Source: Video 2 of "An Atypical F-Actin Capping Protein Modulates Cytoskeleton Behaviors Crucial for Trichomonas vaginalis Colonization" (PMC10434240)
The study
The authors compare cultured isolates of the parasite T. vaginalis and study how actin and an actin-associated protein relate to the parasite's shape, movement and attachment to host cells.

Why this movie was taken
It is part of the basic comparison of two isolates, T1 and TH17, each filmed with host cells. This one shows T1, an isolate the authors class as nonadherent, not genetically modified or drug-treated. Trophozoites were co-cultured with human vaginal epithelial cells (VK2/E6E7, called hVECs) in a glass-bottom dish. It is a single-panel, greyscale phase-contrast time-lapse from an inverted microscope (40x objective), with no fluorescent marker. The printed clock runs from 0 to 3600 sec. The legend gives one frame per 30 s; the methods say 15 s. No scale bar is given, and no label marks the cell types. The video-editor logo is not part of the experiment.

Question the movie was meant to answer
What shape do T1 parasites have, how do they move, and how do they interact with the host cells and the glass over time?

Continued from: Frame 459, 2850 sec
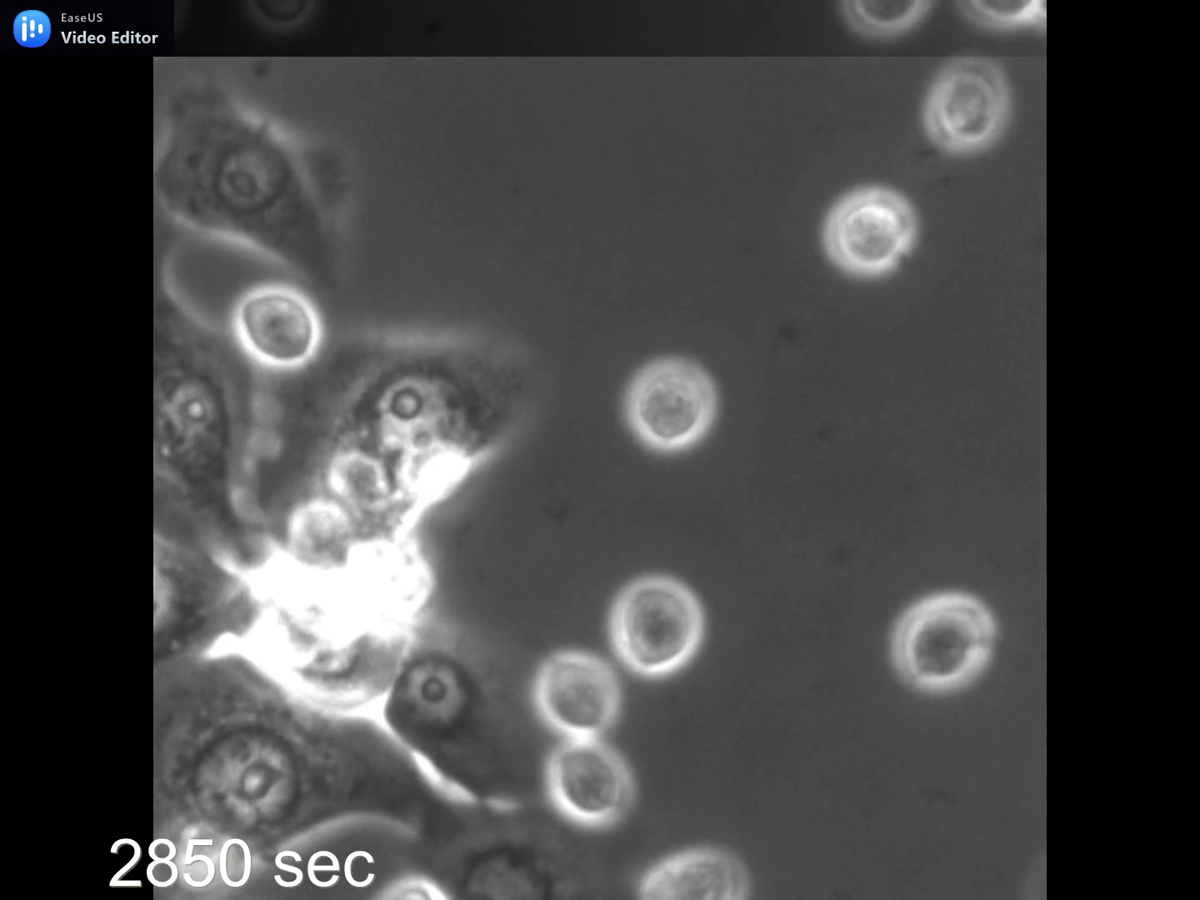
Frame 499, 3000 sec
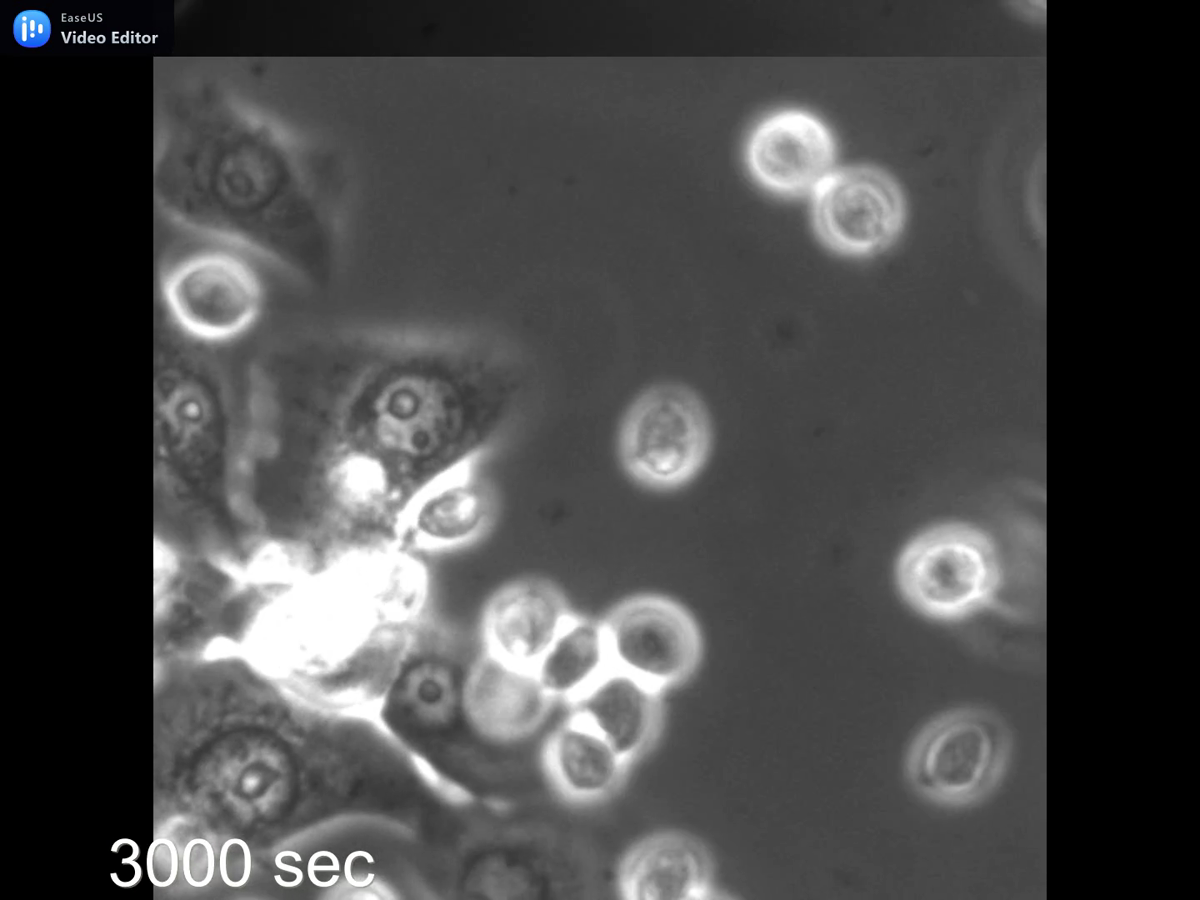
The T1 parasites assemble their largest group over the glass so far, apparently from cells that swim down as well as neighbours already there. Faint out-of-focus rings beside the central hVEC were followed at the same spot by a sharp, round parasite, so a swimmer probably settled there. It then joined the nearly stationary central parasite and others, making a tight group of about six, one of them blurred and perhaps still lying partly above. The members caught between neighbours look small, dark and angular, which fits compression or tilt better than active spreading, since the outer members stay round. Weak sticking may help, but earlier groups dispersed.

At the central hVEC, one body now lies just outside the concave margin and stays there, lens-shaped, while those over the cytoplasm dwindle to one bright body. The uncovered margin looks continuous, which weakens my earlier concern about injury hidden by glare. The gap's parasite again slid along the upper hVEC's border, still without anchoring.

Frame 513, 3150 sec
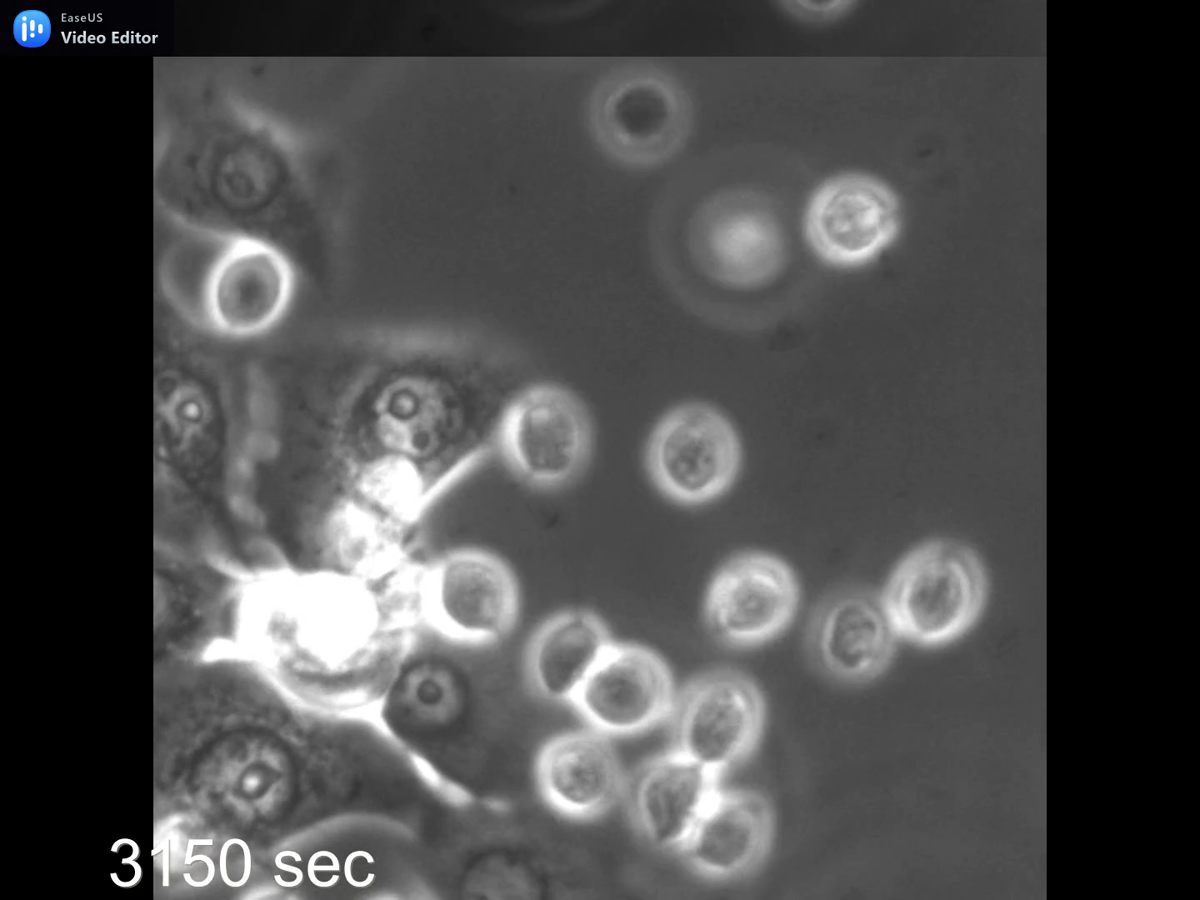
The T1 parasites' largest group falls apart as readily as it formed, so its cohesion was weak. The blurred member left first and the lower two cells separated, leaving a row of three. Its middle cell was squeezed to a narrow barrel with flattened sides; by the end only a pair remained, and the dark member had a curved free side and a flat face only toward its partner. This supports passive compression over active spreading. New arrivals from below formed another small group beside them.

The lens-shaped parasite at the central hVEC's concave margin also gave up its shape: a rounded cell, probably the same one, next lay farther along that border and finally at its pointed end. The exposed margin is thin and continuous, so its earlier thickness was partly merged halo.

Bright bodies again increased over this hVEC's cytoplasm, probably redistributing from the clump, while its nucleus stayed distinct. Elsewhere the outer pair parted, and blurred cells appeared above the glass, consistent with continued swimming. The gap's parasite is still held there, ovoid and unspread.

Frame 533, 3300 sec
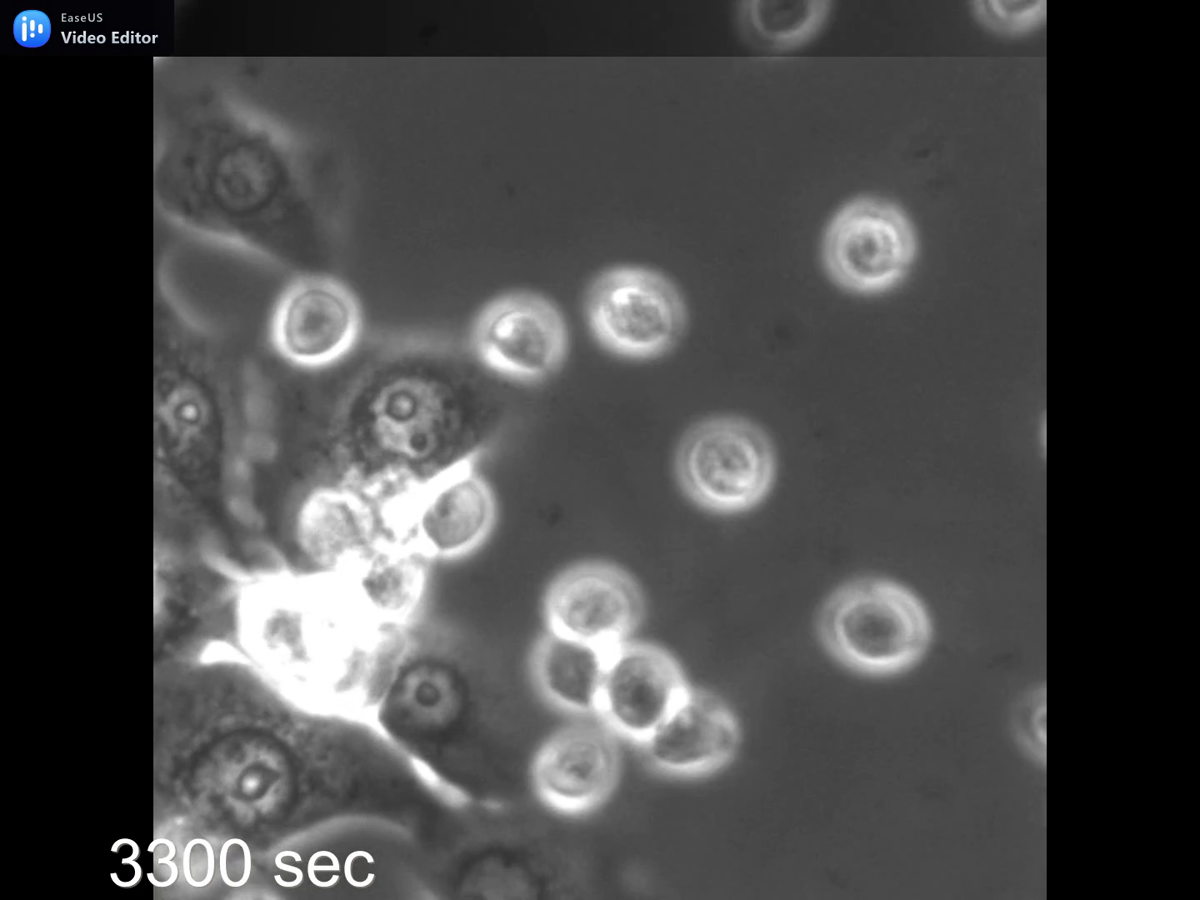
The T1 parasites keep using two epithelial pockets, which suggests that the site influences how long they stay. The parasite long held in the gap slid along the upper hVEC's border to the gap's open end, where it still touches that border. It became rounder, and the curved border stayed behind, so confinement explains its stay better than anchorage.

The parasite at the clump's edge moved into the central hVEC's concave margin and remained through most of the interval, its face flattened against the border. The lens shape thus recurs at this spot, favouring passive fitting, though weak adhesion could help retain it. The parasite at the pointed end moved away.

Over the glass, two parasites met, pivoted around each other and parted. Below them, a row of three compacted, one member curving around or overlapping its neighbour, then became a four-cell chain; its dark member barely moved.

With less glare, rounded outlines appear at the clump's edge and over the central hVEC, so some are probably parasites, although rounded hVECs remain possible. The hVEC nuclei look unchanged.

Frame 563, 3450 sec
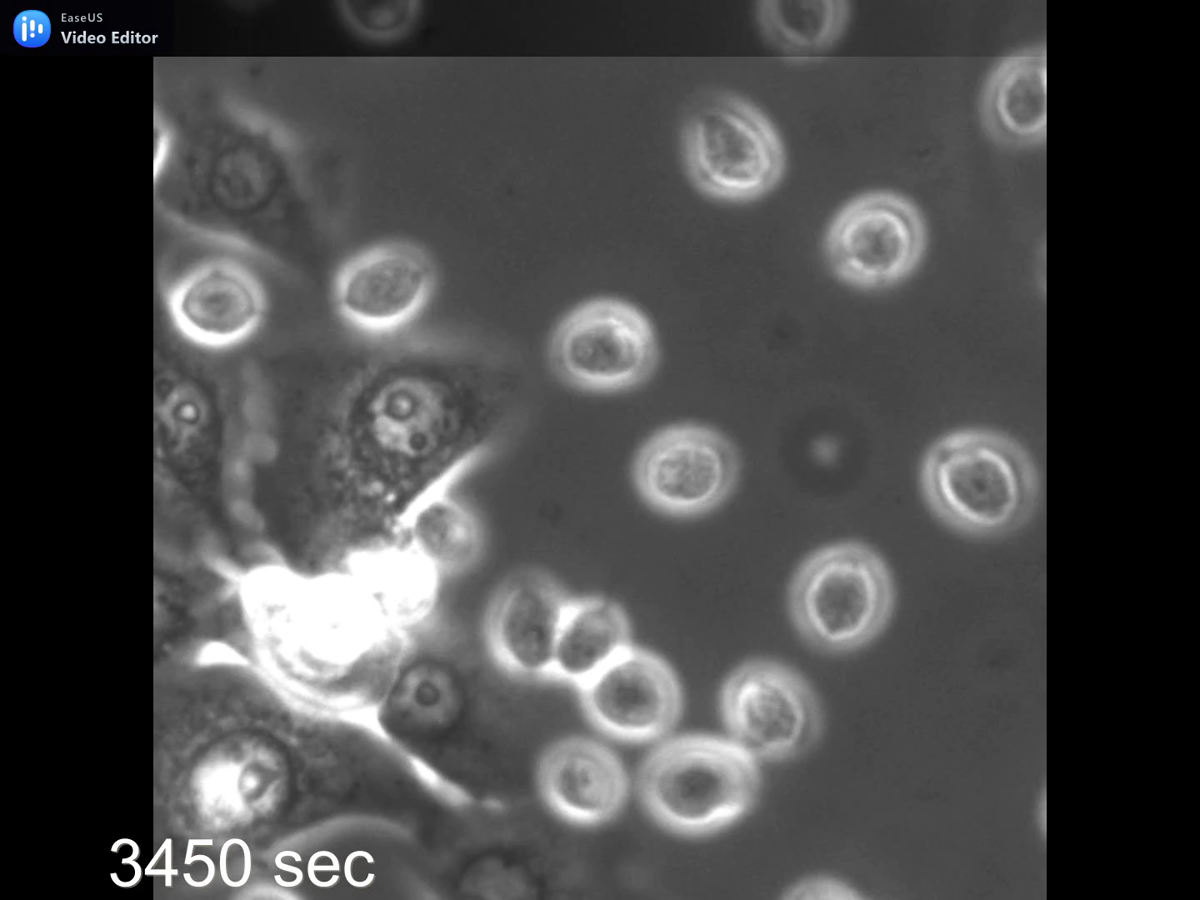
The T1 parasites keep using the same epithelial edges for short stays. The one in the gap has slid steadily back into it along the upper hVEC's border, so it moves back and forth inside a pocket and does not depart. It remains ovoid, and a second rounded parasite now rests just outside. Another touched the central hVEC's pointed end, stayed briefly, then moved onto open glass without flattening. A dimmer round cell lies in the concave margin, though clump glare hid this spot earlier, so it may be a new occupant.

Over the glass, the four-cell chain lost its end member, which met the outer parasite and then parted. The chain's top cell swung around to the side of its dark, angular partner, so the join pivots as well as breaks. More parasites now surround them, and a faint defocused spot fits one swimming above.

Bright bodies cleared from the central hVEC, exposing granular cytoplasm and an intact margin; another now overlies the lower hVEC's nucleus, probably a parasite.

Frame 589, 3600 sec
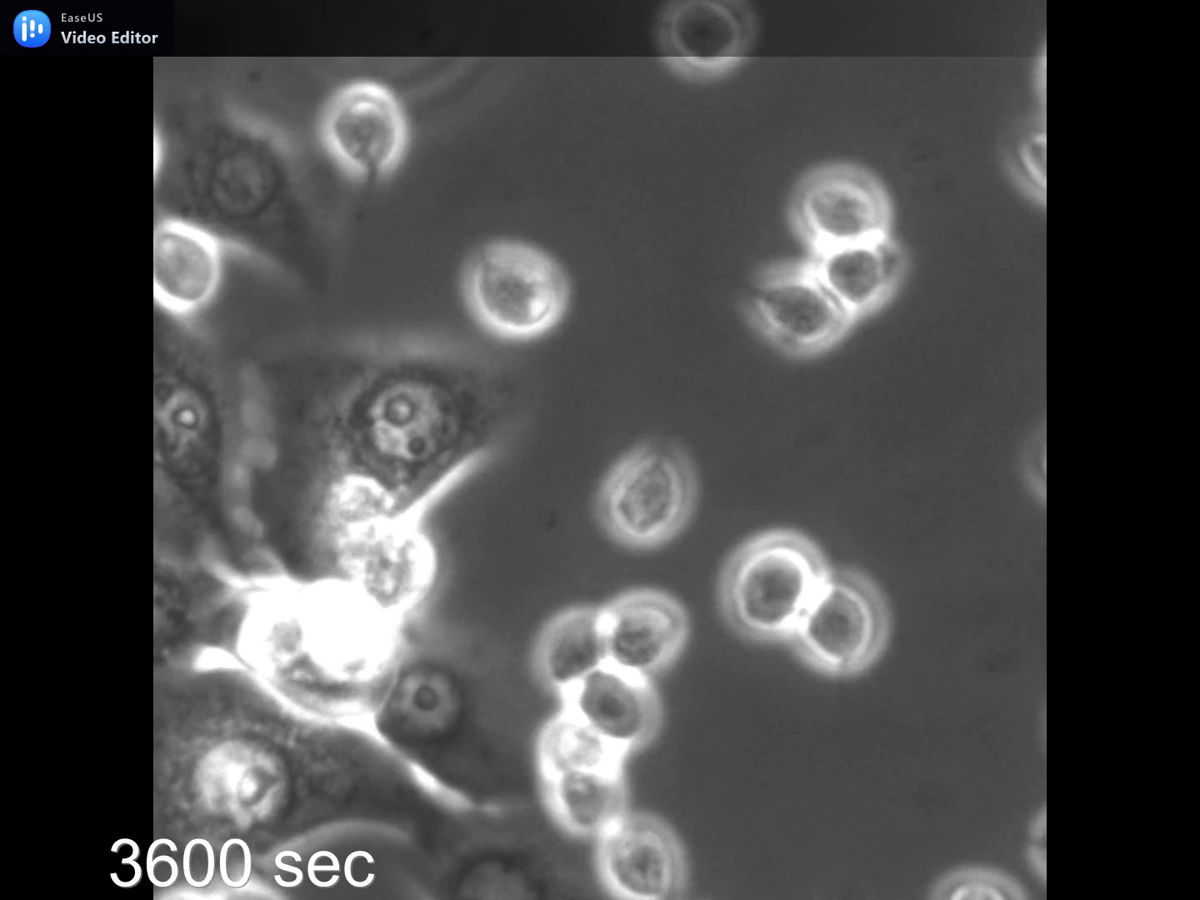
The T1 parasites end the hour still rounded and forming changeable groups. Near the clump, newcomers joined the chain to make about six cells. One caught between neighbours became polygonal while outer members stayed round, again suggesting compression. An edge member then probably left to pair with the outer parasite, and the rest strung out into a chain as a trio formed farther out. Cells thus remain in contact while changing partners, suggesting weak sticking or chance crowding.

The gap's parasite slid deeper along the upper hVEC's border, while the one outside moved away past that cell. It, or its neighbour, ends with a thin dark projection trailing a slight displacement, modestly favouring an axostyle tip over anterior flagella.

Bright, granular bodies again cover the central hVEC's concave margin; some may be parasites. Visible hVEC nuclei remain intact. In this field, T1 visits cells and glass without clear amoeboid spreading, consistent with its nonadherent class, though adhesion strength was not tested.

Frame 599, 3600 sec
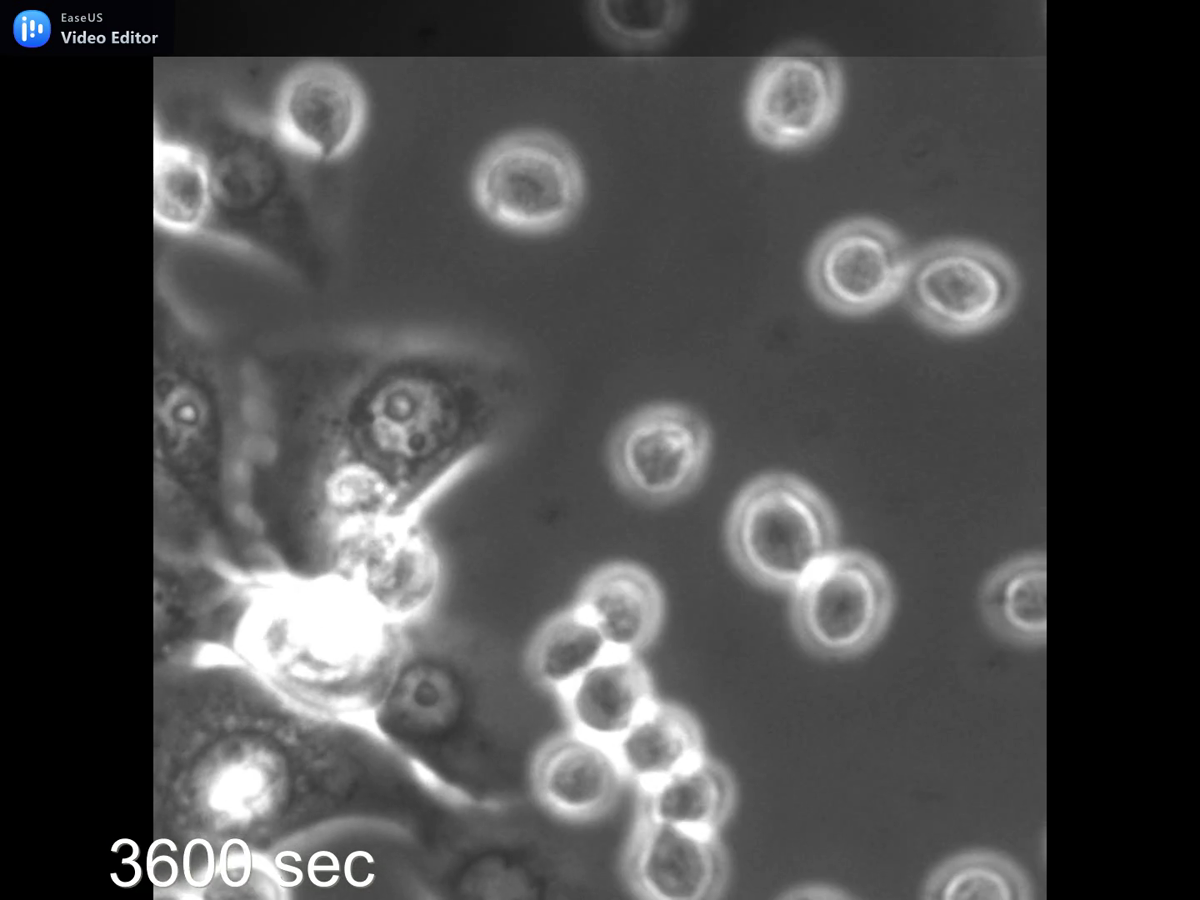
The T1 parasites remain motile and unspread, and their groups loosen without fully dispersing. The trio farther out became a pair and then pivoted. A blurred cell appeared above it and a sharp one later lay nearby, so the third member may have lifted off and resettled, although a new swimmer is equally possible. A large defocused ring beside the central hVEC came and went, fitting a parasite passing well above the glass.

The chain near the clump now shows seven cells. One dark, wedge-shaped member rounded up as the chain opened out, again favouring compression. The outer pair rotated but stayed together, so some weak sticking is plausible.

The gap's parasite slid up beside the upper hVEC's nucleus, exposing an intact curved border behind it. The parasite on that cell's other side lost its pointed projection and then showed it again, trailing its movement, as a rolling cell with an axostyle tip would. The clock still reads 3600, but the images are about 30 s apart, and most cells on the glass shift by no more than about a body width, far less than free swimming would give.

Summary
*T. vaginalis* T1 parasites behave as two overlapping groups of compact, rounded cells: some pass through, and others stay in one place for minutes while rolling or sliding. Known biology suggests that flagella drive the movement and an axostyle supports the body; neither is clearly resolved here. At 0 sec the presumed parasites are round over bare glass, beside a spread hVEC sheet carrying a bright clump of uncertain makeup. By 450 sec they come and go over cells and glass. Around 1350 sec some become angular or half-lens-shaped where they meet neighbours, and those that can be followed mostly round up again.

Stays can be long. One parasite keeps to the lower hVEC's margin for about eleven minutes (300 to 1050 sec), a larger granular one to the upper hVEC for about ten (1800 to 2400 sec), and one slides within the gap between two hVECs for over twenty (about 2250 to 3600 sec). Over bare glass, the central parasite keeps nearly one place for about half an hour, and the outer one stays near its start for the hour. Movement is least around 2400 to 3000 sec. Groups then grow to about six cells, break apart, and re-form as a chain of seven at 3600 sec. Visible hVEC nuclei stay intact, but the upper hVEC's thick border draws in toward its nucleus by about 2850 sec. The label advances in 150 s blocks and skips 1650; separate images are about 30 s apart.

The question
The movie answers shape best: T1 is round to ovoid, sometimes pointed, with no sustained, convincing amoeboid spreading (0, 450, 3000 and 3600 sec). In the companion TH17 movie, parasites flatten into irregular, ragged-edged bodies on glass and hVECs, which I do not see here. The nearest case is the granular parasite, which lay lengthwise along the upper hVEC (about 1950 to 2250 sec), then became a teardrop held at a point and left. Angular cells at 1350 and 3000 sec lie against neighbours, so compression or tilt is likelier.

Cells on the glass mostly shift by less than a body width between images. Roughly half lie within a third of a body width of a cell in the next image, several times more than chance gives. Free T1 swimming, about 2.6 µm/s in other work (PMC9810166), would carry a cell several body lengths in that time. Many are therefore rolling in place, as reported for T1 over hVECs (PMC9810166), while defocused cells (450, 1350 sec) suggest others swim above. Contacts with hVECs are confined to edges and pockets, brief for many and minutes long for some. So T1 is not simply unable to stay; what it lacks here is broad, flattened contact. Without washing or force measurement, adhesion strength is untested.

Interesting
1. Some T1 parasites stay put on bare glass for much of the hour without spreading. Settled cells also form the core of the largest group (3000 sec), which swimmers join. I am fairly sure of the residence, although brief swaps between touching cells could be missed, and unsure whether weak adhesion or gravity holds them. Gentle flow and immobilised parasites would separate these.

2. The granular parasite at the upper hVEC elongated along the margin, then hung from a narrow dark end (about 1950 to 2400 sec), and the hVEC's thick border drew in (2550 to 2850 sec). The narrow end could be an axostyle anchor, as seen in TH17 (PMC9810166), or a tether, and the border change could be unrelated hVEC movement. My confidence is moderate for the events, low for the link. A live tubulin label, with hVECs alone as a control, would test it.

3. One parasite stays in the gap between hVECs, sliding back and forth, and others fit the central hVEC's concave margin (3000 to 3600 sec). Epithelial shape may retain poorly adhesive parasites. I am moderately confident for the gap, less so for adhesion's role. Inert microfabricated pockets would separate confinement from hVEC surface binding.

